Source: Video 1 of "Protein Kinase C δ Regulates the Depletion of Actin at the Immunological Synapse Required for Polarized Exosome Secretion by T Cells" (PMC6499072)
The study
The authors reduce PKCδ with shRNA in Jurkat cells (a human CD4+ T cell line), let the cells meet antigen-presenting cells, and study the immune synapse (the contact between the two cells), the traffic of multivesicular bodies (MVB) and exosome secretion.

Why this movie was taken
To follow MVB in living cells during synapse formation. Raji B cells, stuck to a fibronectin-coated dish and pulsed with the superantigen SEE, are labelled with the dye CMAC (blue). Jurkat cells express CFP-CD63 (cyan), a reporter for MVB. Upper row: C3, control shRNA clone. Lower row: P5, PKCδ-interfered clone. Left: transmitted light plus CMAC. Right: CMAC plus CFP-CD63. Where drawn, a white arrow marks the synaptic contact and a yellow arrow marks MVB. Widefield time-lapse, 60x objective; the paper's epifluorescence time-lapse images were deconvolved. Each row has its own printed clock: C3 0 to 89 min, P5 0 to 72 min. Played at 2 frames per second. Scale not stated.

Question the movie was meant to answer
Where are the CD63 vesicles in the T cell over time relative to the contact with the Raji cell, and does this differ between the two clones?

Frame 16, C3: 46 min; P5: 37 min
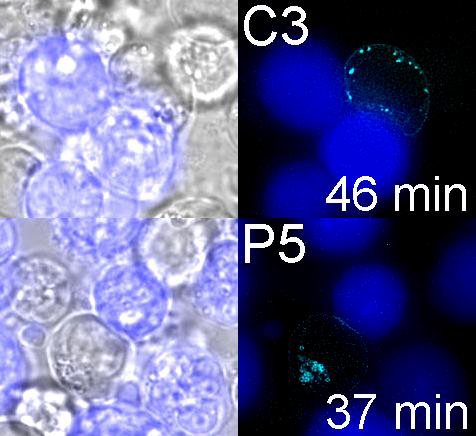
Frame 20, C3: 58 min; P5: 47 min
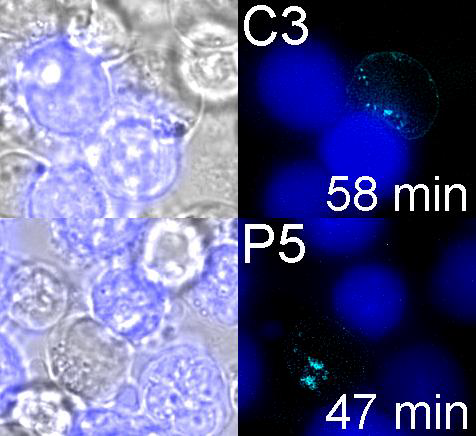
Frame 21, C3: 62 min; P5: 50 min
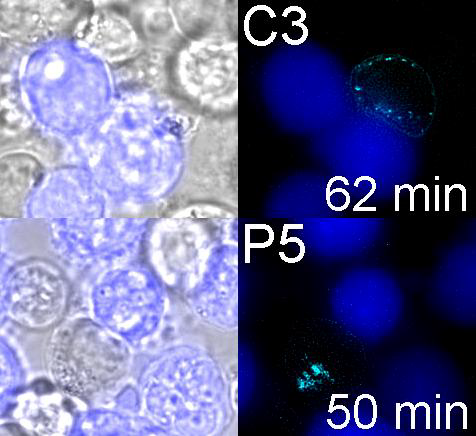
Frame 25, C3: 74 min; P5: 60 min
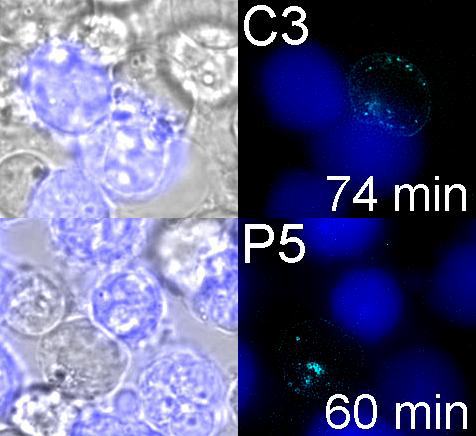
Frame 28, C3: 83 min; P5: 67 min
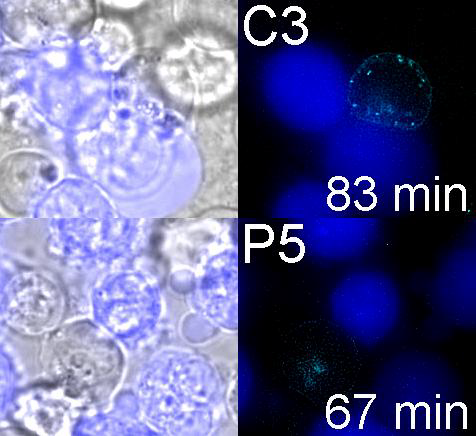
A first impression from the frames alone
The contacted Raji cell loses much of its CMAC signal before its large bleb is visible. Frames: the lower Raji cell is clearly the brightest CMAC cell until the image set shown at 46-58 min. From 62 min it is markedly dimmer, and by 83 min the neighbouring Raji cell, also near the T cell, is brighter than it. Rounded lobes appear at 65 min and the broad bulge by 74 min. Knowledge: CMAC is converted to a product that intact cells retain, so a selective drop can mean membrane leakage or dilution by swelling. Inference: the B cell may have been permeabilised or begun swelling between two CMAC acquisitions, before the bulge. It could have died during the synapse, perhaps through T-cell effector molecules such as Fas ligand. The neighbour did not dim in parallel, which argues against uniform bleaching. CMAC seems to be refreshed only about every fifth time point, so the onset is uncertain. Defocus or a change in cell height could also lower the signal. The earlier notes did not report this loss.

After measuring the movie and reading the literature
A swelling B cell's blue dye looks fainter
In one B cell touching a control T cell, the blue dye becomes fainter relative to its neighbours while the cell bulges, but the movie cannot show that the dye fell before the bulge, that it leaked out, or that the T cell caused it.

The needed tests are missing: no unclipped CMAC before 62 min, no viability dye, no controls without T cells or superantigen. What follows concerns one Raji cell.

The first reader saw something real. The Raji cell in contact with the control T cell starts as the brightest blue cell and ends dimmer than its upper neighbour, while a large smooth bulge grows from it. The proposed order, dye loss first and bulge second, is not established.

CMAC was imaged rarely. The blue layer of the C3 row changes only at frames 6, 11, 16, 21, 23 and 28, so the brightness shown from 46 to 58 min is one held picture. Brightness also shifts between pictures: the neighbour reads 168, 138, 128, 178 in the last four. The contacted cell sits on a clipped plateau near 220 until 58 min. At 62 min its measurable drop is 12%, against 18% and 29% in the other two Raji cells. Selectivity there is not shown, though clipping may hide more.

From 62 to 83 min the peak ratio to the neighbour falls from 1.21 to 0.86 and the integrated ratio from 1.56 to 1.22, while area grows 20%. Against a large loss, the median ratio to the bottom-left Raji falls only from 1.71 to 1.48, and between 68 and 83 min the contacted cell brightens 14% while the neighbour brightens 39%. The bulge region is blue. Dilution in a swelling cell is the simplest reading; leakage or a height change could add to it. The neighbour's steady edge width argues against a whole-field focus shift.

In transmitted light, a round bleb of uncertain owner lies beside the cell at 55 min and a lobe appears at 65 min. With CMAC sampled at 46 and 62 min, the order cannot be resolved.

In 0 of 5 other movies did sampled frames show dimming with a smooth bulge. In Video 5 one Raji dims from 223 to 142 while its partner goes from 225 to 200, without such a bulge but turning granular. In the P5 row of Video 1 one Raji falls from 107 to 71 while another stays near 175. Unequal dimming is not specific to bulging.

The passages read do not mention Raji dye loss; the paper excludes CMAC+ cells from death assays, and its Fas block concerns Jurkat death. Its still of this cell is from 9 min. Loss of a cytosolic fluorophore with shape change already marks target necrosis (PMC9043813). This is at most one uncontrolled case of a swelling, perhaps dying, B cell; T-cell killing is untested.

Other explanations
1. Focus, height, illumination or deconvolution, or a poor reference cell (about 25%). For: every cell jumps between sets; the result depends on the reference cell; unequal dimming occurs without a smooth bulge in Video 5 and the Video 1 P5 row. Against: the neighbour's edge width is steady, which excludes a whole-field focus shift but not a height change of one cell.
2. Partial leakage through a damaged membrane, cause unspecified (about 20%). For: 22% lower integrated ratio to the neighbour, 62 to 83 min, and the bulge. Against: most dye remains, the bulge is blue, only 14% against the other reference, no viability dye.
3. T-cell killing by Fas ligand or lytic molecules (about 5%). For: sustained contact; the paper's introduction describes Fas ligand in T-cell MVB. Against: no test on Raji cells; the paper's Fas-block data concern Jurkat death. Light damage, labelling stress or spontaneous death would look the same.
4. Uniform photobleaching: cannot explain a relative change; the neighbour is bright again at 83 min.

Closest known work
PMC9043813 (opened in passages) is nearest: NALM6 B-lineage targets with human CD8 CTL; primary necrosis is scored as parallel loss of GFP and FRET signals with morphological change. Same: a contacted B-lineage target loses a cytosolic fluorophore and changes shape. Differs: true CTL, calibrated protein reporter, inhibitor controls; not CMAC, Raji or Jurkat. What is left as new: only one uncontrolled Raji cell showing a partial, reference-dependent fall.
PMC5216932 (opened in passages): NK cells against U-2 OS cells; Fas ligand killing is slow, granule killing fast. Relevant to timing only.
PMC5897431 (opened in passages): review of synapse imaging including the Jurkat-Raji model; names photobleaching and cytotoxicity as imaging limits; no Raji CMAC loss in the passages returned.
PMC6499072: the source paper (opened in passages). Other search hits were seen only as title and opening.

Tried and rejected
Left-panel blue minus red as a second CMAC readout: nearly flat in all cells (about 44-69 inside cells), so useless for intensity. Watershed segmentation failed in the first four sets (neighbour area 3-27 px); its integrals were discarded and replaced by a geometric partition. Video 9 P5 as a control: the second Raji is cut by the frame edge. Video 5 as an intact-cell control: the dimming left Raji turns granular and irregular at one edge, so it may be unwell and is not a clean negative.

